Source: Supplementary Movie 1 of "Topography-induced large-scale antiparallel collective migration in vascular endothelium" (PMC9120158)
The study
The authors culture unconfined monolayers of human umbilical vein endothelial cells (HUVECs) on silicone (PDMS) surfaces carrying parallel microgrooves, an idealised mimic of the oriented fibres of the extracellular matrix, and ask how this topography affects collective cell migration.

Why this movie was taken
It is the basic recording comparing the two substrates, and nuclei in such recordings were tracked for analysis. Left panel, labelled FLAT: control flat PDMS. Right panel, labelled GROOVES 5x5x5 µm: grooves with width, spacing and depth of 5 µm. Both are coated with fibronectin. The paper calls the groove direction the x-axis; the grooves themselves are not marked in the frames. Cells were untreated, and were grown for 24 h to confluence before filming. White is Hoechst, a live-cell DNA dye, so only nuclei are visible, not cell outlines or junctions. 20X objective; the methods give 15 min intervals over 24 h; the printed clock runs from 00:00 to 23:39 h over 87 frames, about 16.5 min per frame. Scale bar 50 µm.

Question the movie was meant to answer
How do cells in a confluent endothelial monolayer move over a day on a grooved surface compared with a flat one?

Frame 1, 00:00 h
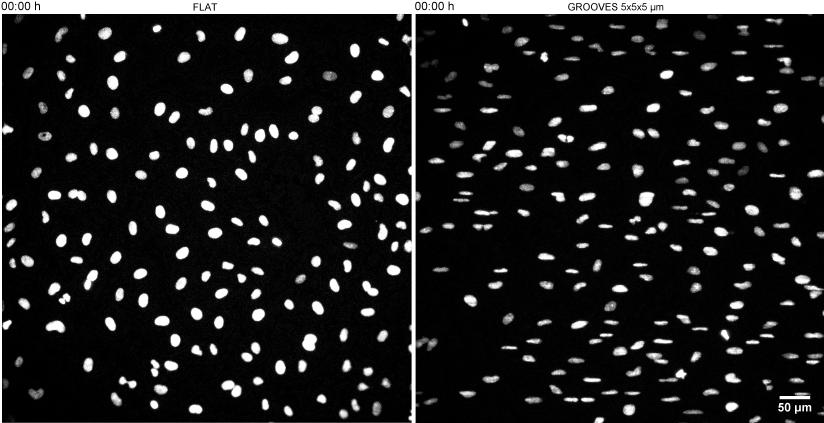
These are two confluent sheets of human umbilical vein endothelial cells, the cells that line blood vessels. Each cell grips the fibronectin through integrin adhesions and pulls with actomyosin, while VE-cadherin junctions tie it to its neighbours, so in such monolayers cells keep crawling but must move with or around each other. Hoechst shows only the nuclei, so the dark spaces between them are probably spread cytoplasm rather than bare substrate. The experiment asks whether a physical cue under the cells, grooves about as wide as a slim nucleus, can give this crowd a shared axis of movement. In many cell types ridges orient adhesions and stress fibres, which is called contact guidance.

After 24 h of growth, the two sheets already differ. On flat PDMS the nuclei are plump ovals whose long axes point in all directions, so the cells share no obvious axis. On grooves many nuclei are slender and lie parallel, which presumably marks the groove direction. Aligned stress fibres may be compressing them, or they may be partly sunk into the grooves; nuclei alone cannot separate these. Rounder nuclei persist among them, so the response is uneven. An aligned nucleus gives an axis, not a heading; movement remains to be seen.

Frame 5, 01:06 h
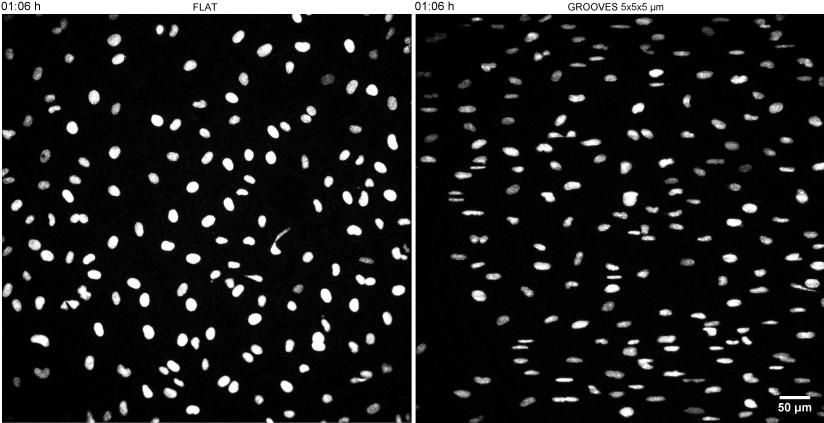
Both sheets are moving without loosening. On flat PDMS each endothelial cell takes its direction from its own protrusions and from pulls by its neighbours, so it moves in small groups with no common course: some nuclei travel roughly 25 µm in the hour, others nearby hardly move, and adjacent groups head different ways. Their long axes also swing as they go, so nothing beneath the cells is holding an orientation.

On grooves most slender nuclei stay parallel, and the clearest movements follow that axis in both directions. One large nucleus slides about 25 µm one way while another goes about half as far the opposite way. The grooves therefore seem to supply an axis without choosing a heading.

A few nuclei on flat PDMS deform sharply. One is pulled into a long curved strand within about half an hour and stays so; squeezing, tethered chromatin or a failing cell could each explain it, and Hoechst alone cannot decide.

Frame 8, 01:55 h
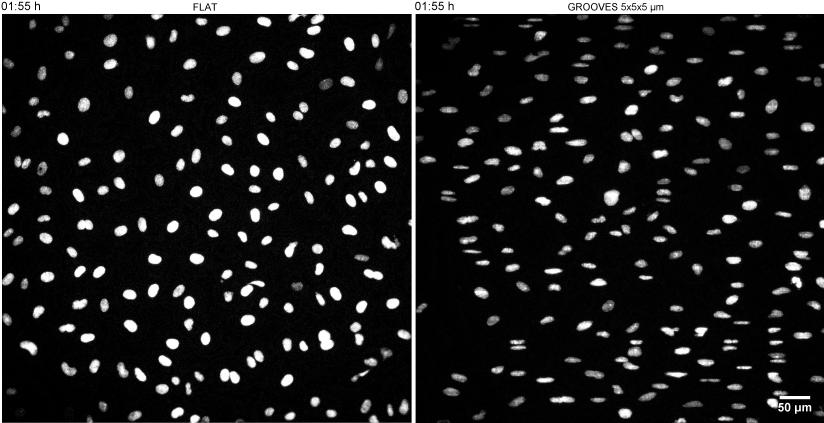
On flat PDMS the strand-like nucleus keeps its shape for a while, then shortens within about half an hour to a stubby, tapered body. That recoil weakens the failing-cell reading: intact chromatin and lamina can spring back once a squeeze or tether releases. Another nucleus that looked like two triangular pieces, joined by a thin bridge, also regains a compact and then two-lobed form, so twisting or squeezing is more likely than fragmentation.

The flat sheet keeps rearranging locally. One nucleus turns nearly a quarter circle while travelling about 20 µm, and two neighbours slide past each other, as expected if cells exchange neighbours without a shared guide.

On grooves the alignment holds. A large, rounded nucleus moves about 30 µm along the groove axis, keeping one heading throughout. HUVEC nuclei on grooves of this size can sink in completely, but they then become long and thin (PMC11923911). This one is roughly 20 µm across, so it must lie largely above the grooves, and guided travel does not require a slender or fully sunken nucleus. Probably the cell's adhesions and stress fibres read the ridges, and the nucleus is carried along.

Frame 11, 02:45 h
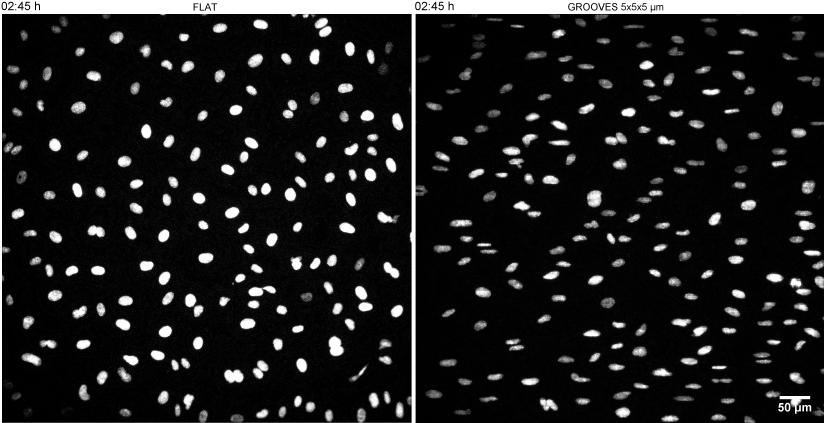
Cells on flat PDMS now show short-range cooperation: at least four neighbouring nuclei near the middle of the sheet travel about 35-50 µm the same diagonal way, while others beside them move the opposite way or hardly at all. Pulling through VE-cadherin junctions, or following into space behind a leader, could create such a stream; nuclei alone cannot separate these. The nucleus that recoiled from a strand is now compact but ragged, with small knobs on its surface, so the stretching probably left blebs or torn-off chromatin.

On grooves the opposing traffic is confined to one axis, and it is beginning to sort itself by position. Across a swath roughly 300 µm wide most nuclei head one way, while a narrower strip beside it runs the other way. Cells that share a track and pull on one another would tend to agree on a heading. The large, rounded nucleus lies in the wide swath and goes another 25-30 µm with its neighbours, almost without sideways drift. Two slender nuclei lying side by side advance roughly 40 µm together, perhaps because their cells are coupled. Another nucleus tilts oblique yet still travels along the axis, further evidence that guidance does not depend on nuclear alignment.

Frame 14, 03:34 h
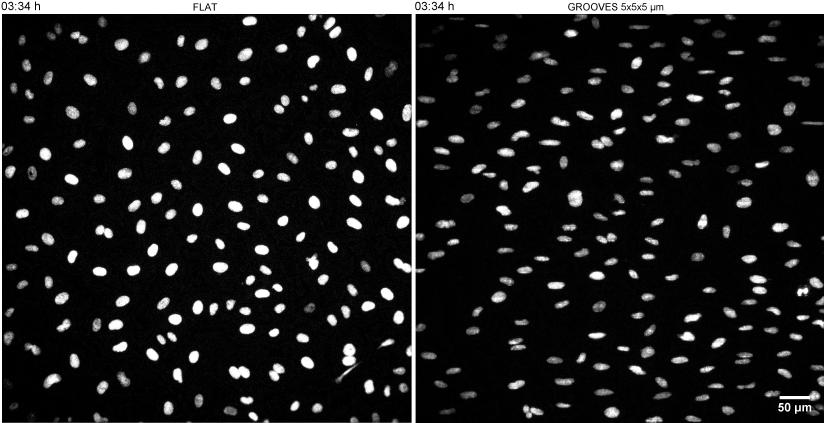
On flat PDMS, the endothelial cells' shared headings prove short-lived. Of two neighbouring nuclei in the middle of the sheet, one travels almost 60 µm, slowing as it goes, while the other stops after about 20 µm. Two small nuclei pass between neighbours in lockstep, covering about 45 µm; one flanking nucleus stays put and the other moves the opposite way. The pair may be recent daughters or share one binucleate cell. A tapered nucleus retracts its tail, probably as a local pull or squeeze eases.

One dim, speckled nucleus condenses to a small, bright bar and within a quarter hour becomes two matched bodies about 20 µm apart, separating across the bar. That sequence of metaphase plate and anaphase marks a division, so the confluent sheet has not stopped proliferating.

On grooves, the large, rounded nucleus advances another 30 µm at a steady pace, with the same heading. Another turns nearly crosswise yet moves about 20 µm along the axis, strengthening the case that the cell's adhesions and cytoskeleton, rather than nuclear orientation, set the track.

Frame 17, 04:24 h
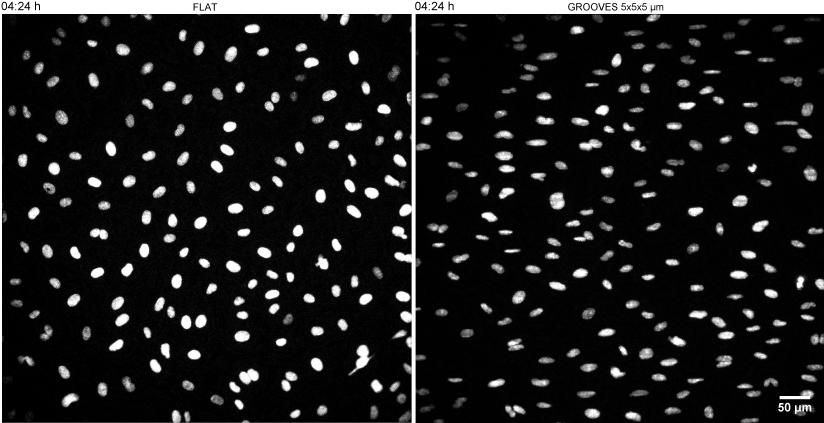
Endothelial cells on flat PDMS are exchanging places at close quarters. Two nuclei toward one side pass each other and reverse their order, each moving roughly 25-35 µm. Elsewhere, two converge until they lie side by side while an adjacent one travels about 30 µm the opposite way. Junctions in such monolayers can remodel under this shear, though VE-cadherin is not visible here. A second strand-shaped body, not the nucleus that recoiled earlier, has been drawn out from a short bar over the past hours and now overlaps a rounded pair, so a thin part of one cell probably lies over or under its neighbour.

The two small, bright bodies stay paired, grow dimmer and separate slightly, as expected of daughters decondensing their chromatin. This confirms the division.

On grooves, the large nucleus advances another 30 µm on the same heading, while others make similar trips both ways. A crosswise nucleus swings back toward the groove axis while shifting about 15 µm across it. Misalignment is therefore reversible, and the ridges bias the route without acting as walls.

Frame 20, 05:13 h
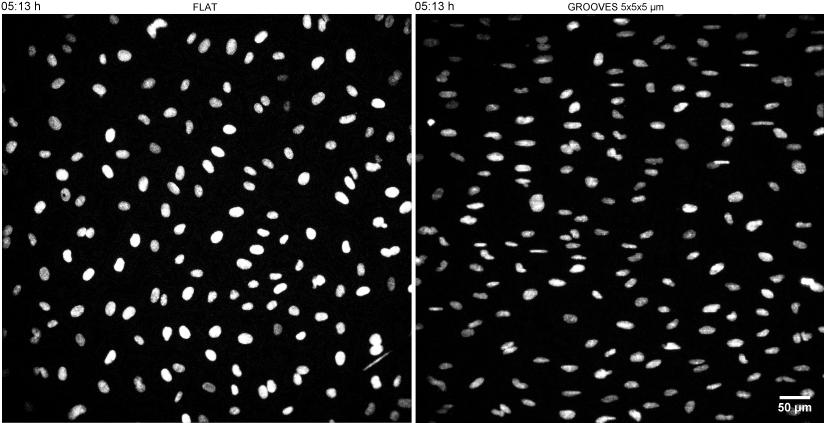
Contacts on flat PDMS keep forming and breaking, so being neighbours does not commit these cells to a shared course. Of two nuclei side by side, one barely moves while the other leaves it by about 25 µm, yet a touching pair lower in the sheet travels roughly 30 µm together. Local junctional pull and each cell's own crawling could produce both outcomes.

The thin strand now lies clear of the rounded nuclei it overlapped, having moved on a different path, so the two were passing rather than fused. It is straight and still about 50 µm long, over twice a typical nucleus here. Tension or squeezing could hold a nucleus that way, but a stained remnant is also possible.

On grooves, the large, rounded nucleus advances another 30 µm on its old heading, while a needle-like one slides about 35 µm along the axis with almost no sideways drift. Their similar progress suggests that nuclear width hardly limits guided travel here. In other recordings of HUVECs on grooves this size, however, cells moved faster while their nuclei were confined in a groove (PMC11923911), so two nuclei cannot settle the point.

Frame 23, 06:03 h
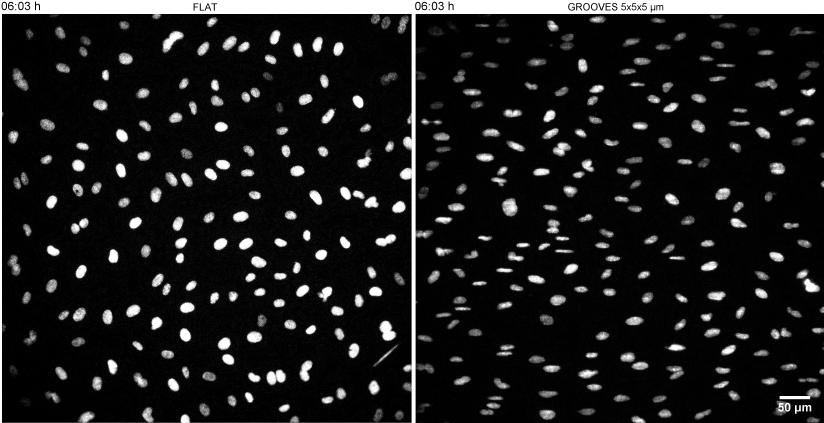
An endothelial cell on grooves now divides, so the aligned sheet is still proliferating too. Near one edge, a small, bright body becomes two matched bodies within a quarter hour. They separate along the groove axis to about 20 µm and dim, as expected of daughter chromosomes decondensing, whereas an apoptotic nucleus would more often leave uneven pieces. Cell elongation commonly orients the spindle, so the grooves may have set this division's direction, but one case cannot show it.

The large, rounded nucleus advances roughly 45 µm, faster than its earlier 30 µm or so, on its old heading.

On flat PDMS, cells fill each other's places. As an oval nucleus moves away by about 40 µm, a neighbour takes its spot, the smaller nucleus beside that one swings around it, and a lobed nucleus approaches from the other side. Junctional pull or crawling into freed space could explain this. The strand drifts about 25 µm, roughly as far as nuclei around it, and stays straight, so it remains unexplained.

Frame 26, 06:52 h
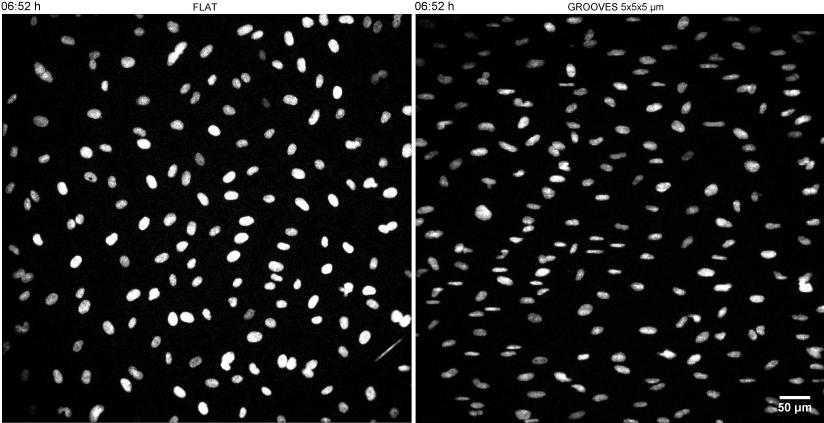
Two endothelial cells on flat PDMS now circle each other, the clearest sign yet that close contact does not fix who sits beside whom. Two nuclei side by side close in until almost touching, swing past each other through more than a quarter turn, then part, each travelling about 30 µm. Each cell yielding to the other's crawling, or a torque passed through shared junctions, could produce this. Farther down, two nuclei converge until they overlap, probably because one cell rides partly over its neighbour. The nucleus that was drawn into a strand in the first hour and then turned ragged now travels about 35 µm, trailing small satellite lumps. They are probably blebs or micronuclei left by the stretching, and its cell has survived the damage.

On grooves, the sheet is dividing into lanes. Bands of cells spanning the field and roughly 100-200 µm across move together along the axis, and adjacent bands run opposite ways, so shear is taken up where they meet. The large nucleus advances about 45 µm inside one such lane, on its old heading, with perhaps 5-10 µm of sideways drift. One crosswise nucleus stays crosswise while moving about 20 µm along the axis: its cell follows the grooves without first turning its nucleus.

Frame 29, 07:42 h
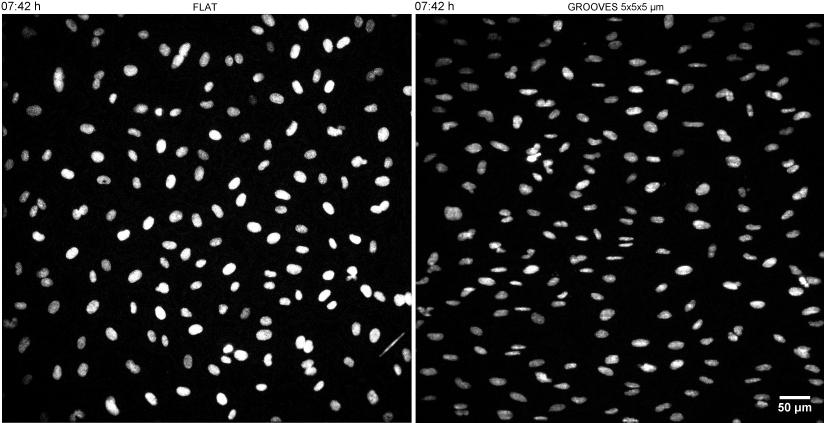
The endothelial cells on flat PDMS pull out of a shared formation. Three nuclei in a rough column disperse: the middle one travels about 55 µm at a steady pace, the lowest moves about 20 µm to the other side, and the top one shifts only about 15 µm. The middle cell's own polarity therefore seems to outweigh pull from its neighbours.

Division may continue there too. Where two nuclei had overlapped, three now lie together: an oval and two small, matched bodies about 18 µm apart. Daughters of one cell would fit, though a hidden third nucleus could have emerged. Elsewhere a small, bright nucleus appears and a neighbour moves toward it; the two look like a dividing pair, but they come from separate places. The strand barely moves.

On grooves, the large nucleus covers about 50 µm, a little more than the 45 µm of each of the two previous intervals and well above its earlier 30 µm. Its heading holds while its outline becomes less round, so its cell is probably more strongly polarised or meeting less resistance. The lanes either side of it keep their opposite headings. Two needle-like nuclei now lie abreast and parallel, still following the shared axis.

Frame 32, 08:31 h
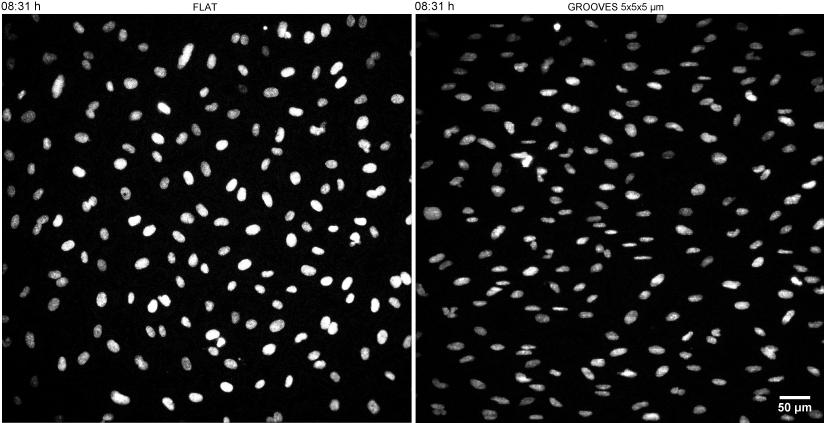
Endothelial cells on flat PDMS keep some partners and lose others. One touching pair of nuclei travels about 50 µm without separating, while a neighbour barely moves and another goes roughly 25 µm the opposite way. The small matched pair also stays together, turning about each other, which suits daughters; the oval beside it leaves by about 45 µm and a different oval takes its place. The nucleus with satellite lumps moves nearly 60 µm, still carrying them behind it, so they are attached or in the same cell, and past stretching has not stopped that cell from crawling.

The strand slides over 40 µm along its own length in a quarter hour, then leaves the field. That sudden speed makes loose stained material likelier than the stretched nucleus I proposed earlier. The small, bright nucleus and the neighbour that approached it now overlap as one oval outline, another case of one cell riding over the next.

On grooves, the large nucleus covers about 35 µm, slower but steady on its old heading. Nearby, several bright bodies draw into a clump, through overlap or perhaps cell death.

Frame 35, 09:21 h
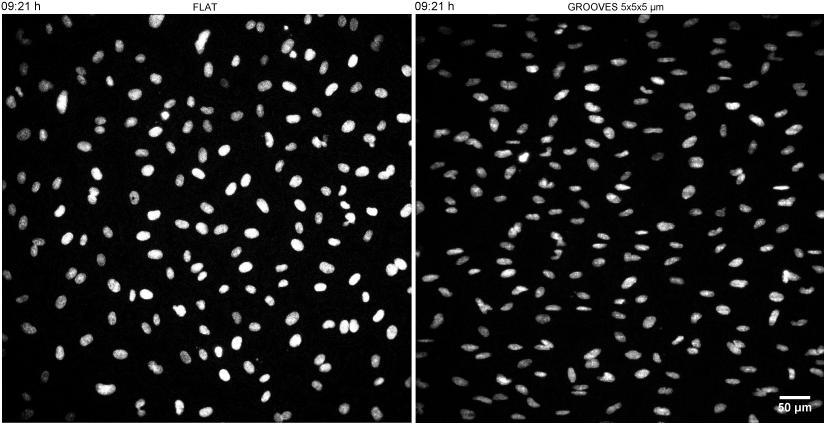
The endothelial cells on flat PDMS briefly move in file. A touching pair of nuclei shifts about 30 µm together, rotating until abreast, while a smaller nucleus behind travels nearly 50 µm and closes on them. Following into freed space or junctional pull would both fit. Another side-by-side pair instead slides past each other: one advances about 20 µm, the other barely moves. The nucleus with satellite lumps slows to about 30 µm but keeps its lumps. As it and a small nucleus approach from below, the nucleus ahead bends into a crescent with little displacement, possibly squeezed by crowding or shaped by its own cytoskeleton. The small matched pair drifts somewhat farther apart as a large oval sweeps past, so even presumed daughters need not stay together.

On grooves, alignment persists and the bright clump resolves into separate nuclei, favouring overlap over wholesale cell death, although one remains compact and bright. The large nucleus reaches the field edge and apparently leaves, with no reversal seen.

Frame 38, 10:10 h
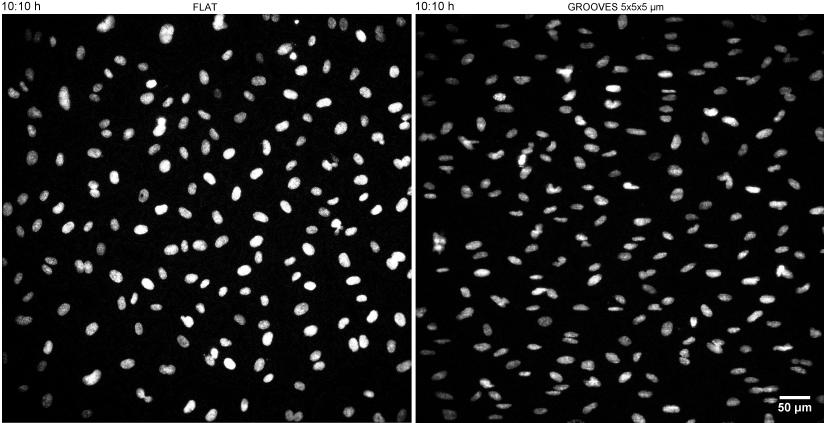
Crowding on flat PDMS eases as quickly as it builds. The touching pair goes on about 30 µm together, still abreast, but the smaller nucleus that had closed on it takes another course, so that file was temporary. The crescent nucleus becomes a straighter bean as a small neighbour moves off by about 30 µm, which favours squeezing over a fixed deformity, though its own cytoskeleton could also have relaxed.

The nucleus with satellite lumps changes course, travelling roughly 25 µm sideways and partly back. Its lumps stay on the same side of it and so no longer trail: they seem attached to or confined beside the nucleus, not simply dragged behind it. Elsewhere two nuclei converge and overlap, without evidence of division.

On grooves, the opposing lanes are now plain. In each band of the sheet most nuclei advance the same way, and the next band runs the other way, while a few cells in every lane go against the stream. One needle-like nucleus appears to travel about 45 µm along the axis, another only 10-15 µm the opposite way. Neighbours dragging on each other through junctions would favour such agreement, though junctions are not visible. A bright clump also enters from the edge and advances along the axis; it could be overlapping nuclei or a damaged cell.

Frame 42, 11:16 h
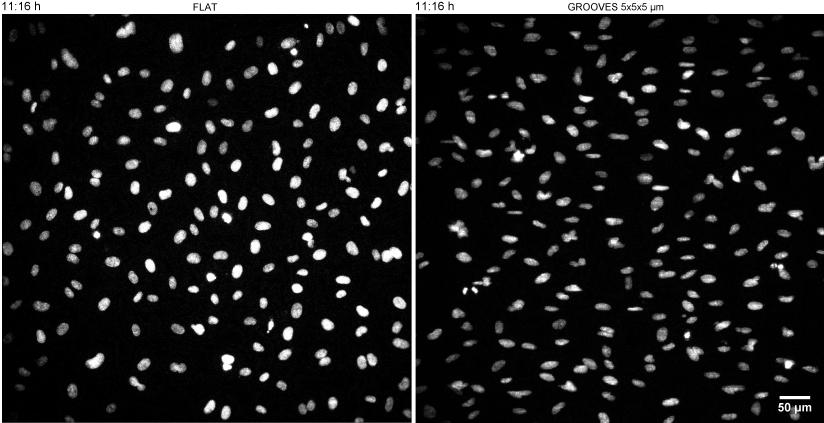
Endothelial cells are probably both lost and replaced within these confluent sheets. On flat PDMS, a small, bright nucleus turns ragged, sheds tiny pieces and shrinks to a sliver, all within about 50 minutes. Uneven fragments that do not form a matched pair point to apoptosis, although Hoechst cannot show caspase activity. Surrounding nuclei do not rush inward, so any gap is probably closed by neighbours spreading their cytoplasm.

On grooves, an oval nucleus condenses to a narrow bar lying across the groove axis, like a metaphase plate, then gives two small bodies that separate along that axis to about 17 µm. Near one edge a second nucleus does the same, its daughters also parting along the axis. With the earlier case that makes three axial divisions, as expected if elongated cells orient their spindles along the grooves. Elsewhere several small, uneven bodies appear, more like a dying cell.

The bright clump on grooves advances about 30 µm along the axis but also shifts roughly 25 µm across it, so guidance remains a bias. The lumpy nucleus on flat PDMS turns sideways, travelling about 50 µm with its lumps still attached.

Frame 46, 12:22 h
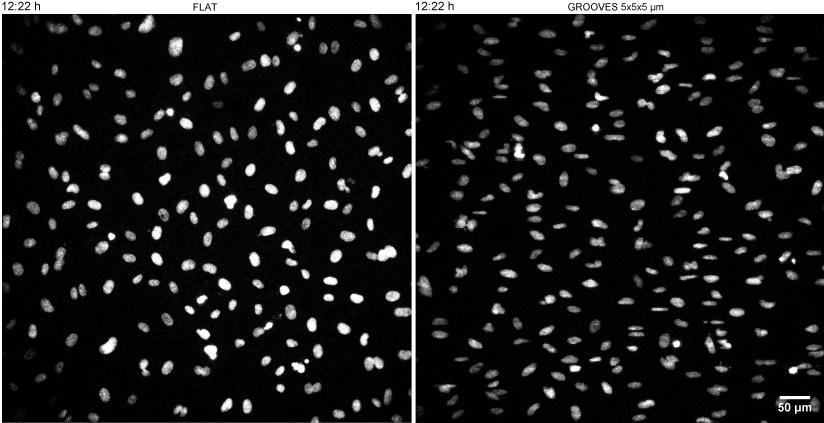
The nucleus that shed pieces on flat PDMS is not cleared: it stays in place for the whole hour, sheds nothing more and becomes a small, smooth oval, while an oval neighbour creeps about 20 µm until it touches it. The faint pieces lie a short way off. Apoptosis is therefore less certain; a slow-cleared remnant fits, but so does a damaged nucleus that survives. Endothelial cells can engulf apoptotic neighbours, but this approach could equally be crawling into freed space.

Two bright nuclei nearby converge within about 15 minutes and stay overlapped as one lobed body. Lower down, another overlapping pair separates, then overlaps again, so cells riding over each other is likelier than fusion. Two smaller nuclei draw from roughly 35 to under 20 µm apart, then part again, another sign that partnerships on flat PDMS are brief.

On grooves, the shared axis persists, and needle-like nuclei lie stacked in parallel in several places. A bright two-lobed body near one edge travels about 45 µm along the axis at a fairly steady pace, with roughly 10-15 µm of sideways drift. A clump near the opposite edge hardly moves, so guidance does not ensure travel; crowding or cell damage may hold it there.

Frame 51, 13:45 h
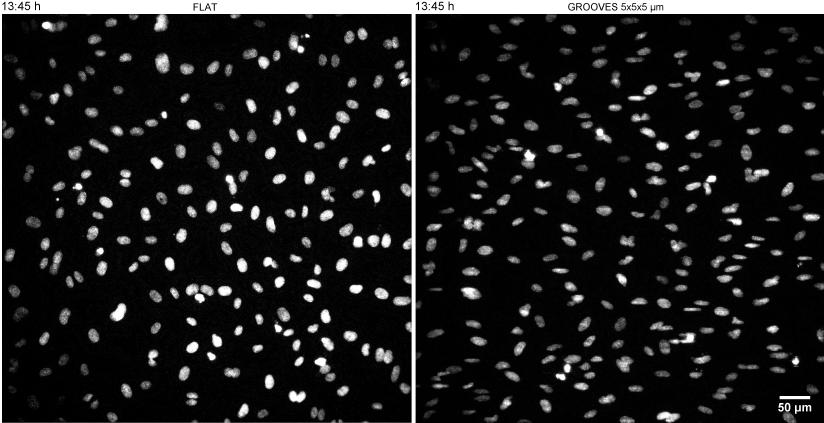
Overlap between endothelial cells on flat PDMS proves temporary. Two bright, lobed bodies in the middle and lower sheet each separate into two nuclei, ending roughly 30-40 µm apart, so cells riding over each other fits better than fusion. Two ovals lying side by side keep their order while travelling about 40 µm, until they line up with an almost stationary neighbour. Junctional coupling or shared polarity could hold them together. Near one edge several tiny bright bodies appear within about a quarter hour, possibly another apoptotic nucleus, though drifting debris would look similar.

On grooves, a large nucleus lying steeply across the axis turns until it is nearly parallel while travelling about 70 µm along it. It speeds up from about 5 to 20 µm per quarter hour, with only about 10 µm of sideways drift. Since other nuclei travelled crosswise, turning is probably not required; both changes may follow stronger polarisation of its cytoskeleton along the ridges.

